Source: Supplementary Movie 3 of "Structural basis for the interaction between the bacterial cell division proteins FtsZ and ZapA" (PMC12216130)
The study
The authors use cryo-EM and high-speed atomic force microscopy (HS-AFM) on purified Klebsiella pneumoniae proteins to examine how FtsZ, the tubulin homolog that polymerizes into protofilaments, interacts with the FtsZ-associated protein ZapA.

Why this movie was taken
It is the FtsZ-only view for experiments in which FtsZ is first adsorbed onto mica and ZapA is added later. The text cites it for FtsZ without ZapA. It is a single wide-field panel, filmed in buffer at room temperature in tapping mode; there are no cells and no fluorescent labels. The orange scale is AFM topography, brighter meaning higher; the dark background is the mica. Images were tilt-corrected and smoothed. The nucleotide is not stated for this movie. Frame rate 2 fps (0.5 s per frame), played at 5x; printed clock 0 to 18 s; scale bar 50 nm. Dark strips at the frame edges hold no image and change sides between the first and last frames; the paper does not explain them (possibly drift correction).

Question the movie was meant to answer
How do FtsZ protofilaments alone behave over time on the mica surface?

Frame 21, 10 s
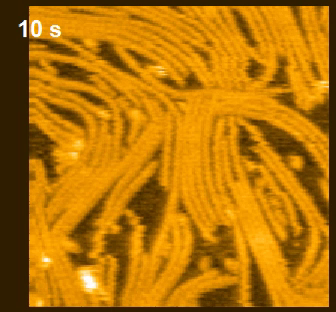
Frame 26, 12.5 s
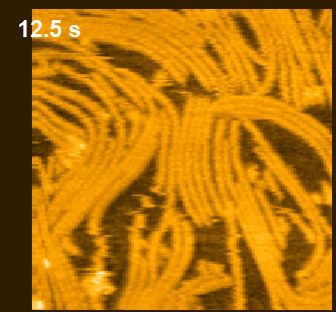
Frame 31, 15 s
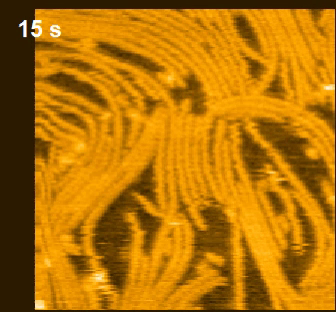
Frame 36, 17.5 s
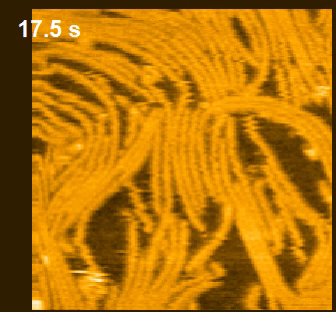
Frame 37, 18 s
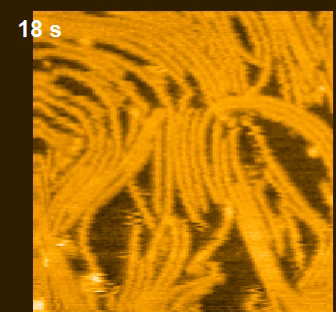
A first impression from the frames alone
Trunk strands show free ends at both poles after the junction parts, and the polymer seems to shorten rather than slide. Seen: from about 12 s the left trunk strands end in a gap at the top, and their lower tips end over bare mica. The lower tips retreat between 12.5 and 14.5 s, yet the tops do not visibly advance into the gap; if anything they sit slightly lower later. Sliding upward as rigid rods, or treadmilling with growth at the top, should push the tops outward. Inference: these strands probably lost subunits or short fragments. The notes called sliding unresolved because the opposite ends were missing, but this window may supply them. Caveats: some tops are briefly bridged to the upper sheet, and residual drift is comparable to the small shift of the tops.

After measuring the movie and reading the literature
One FtsZ strand looks shorter; loss is unproven
In a dense sheet of the bacterial division protein FtsZ, one of three strands that could be followed became about a quarter shorter at its visible ends instead of sliding, but whether it truly lost protein or passed a piece to its neighbours could not be shown.

FtsZ protofilaments can treadmill, growing at one end and shrinking at the other. Here a packed trunk of strands parts from the sheet above it at about 11.5 s, while mica opens at its base, so both ends of a few strands become visible. The first reader proposed that they lose subunits rather than slide.

The decisive test for loss came out weak. If strand tops had dissolved, filament area and height around them should drop. The area in the top window falls by only 28-36 nm2, where about 60 would be expected for S5's top piece, and the height signal is unchanged and rises in the adjoining arc. Over the whole trunk the change is within scatter. So loss at the top is not shown, and a piece may have joined neighbours.

What is seen: of three strands with both ends visible, one (S5) becomes clearly shorter with no top advance, one (S4) partly, one (S3) not. S5 is free at both ends in 10 of 14 frames; it measures 88-91 nm in the three earlier ones and 64-70 nm in the seven later ones. Its lower end retreats over about 3 s and stays back. After landmark correction its top sits 10-15 px lower, never higher, in the free frames. S4's lower end retreats too, but its top may finish up to 5 px higher, so a small slide is open. S3's lower tip stays in place, which excludes drift and corrects the claim that the lower tips retreat. S5's top is bridged or censored in 4 of 14 frames, and in frame 33 the gap is refilled.

Rigid sliding and top-growing treadmilling are therefore refuted for S5 only. I favour loss at the lower end, where the base gap shrinks in filament area through frame 31, with rearrangement at the top. Pure rearrangement is not excluded. Cause is untested: nucleotide is not given for this movie, probe force cannot be judged, and subunits are not resolved.

The paper says only that the filaments 'fluctuated somewhat', its legend names diffusion, and Fig. 5e and Supplementary Figs 7, 12 and 13 show stills or heights. HS-AFM of S. aureus FtsZ on mica already reports random growth and dissociation at almost all ends within seconds, fission, and no treadmilling. What remains new is one strand in a packed sheet of another species. None of the five other movies could test it. Interest is low.

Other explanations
1. True loss from both ends of S5, as the first reader thought (about 20%). For: shorter in 7 of 7 later free frames. Against: near-conserved area and height at the top, and re-bridging in frames 33 and 36.

2. Pure rearrangement, no loss: pieces bend, break and pack against neighbours at both ends (about 20%). For: whole-trunk area and height are about conserved; strands visibly re-pack. Against: base-gap area falls through frame 31 and S5's lower end stays over bare mica.

3. Mobile tips swept by the probe (about 5%). For: streaks at the base in frames 28-31. Against: the lower end stays short for about 4 s.

4. Rigid upward sliding or treadmilling (about 3% for S5). The top should be about 20 px higher and is instead 10-15 px lower. For S4 a slide of up to about 5 px is not excluded.

5. Drift, threshold or identity error (about 2%). Landmark correction leaves the result unchanged.

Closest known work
PMC7914567 (opened) is the nearest: HS-AFM of S. aureus FtsZ on mica; almost all ends of truncated filaments elongate and dissociate at random within seconds, with bursts above 20 nm/s, fission and parallel arrangement; no treadmilling on mica. Same: end changes on this time scale, both ends, no treadmilling. Differs: species, truncation, known nucleotide, straight tracked filaments. Left as new: only one K. pneumoniae strand in a packed, washed sheet, with loss not proven.

PMC2776577 (opened by keyword): E. coli FtsZ on mica exchanging monomers and reorganising; mainly a model.

PMC12216130 (source, opened): fluctuation and diffusion only.

PMC6566678 (abstract only): tightly attached filaments grow from both ends.

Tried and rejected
Ridge tracer jumped between strands, replaced by fixed corridors with censoring. Registration on the thick bundle failed after frame 32 (correlation 0.41-0.48). Subunit repeat along strands gave no distinct peak. Arc ridge counts too variable. Movie 5 and 6 controls too noisy. The area and height balance came out against loss at the top, so the earlier 65% for loss from the ends and the 0.25 novel case were lowered.

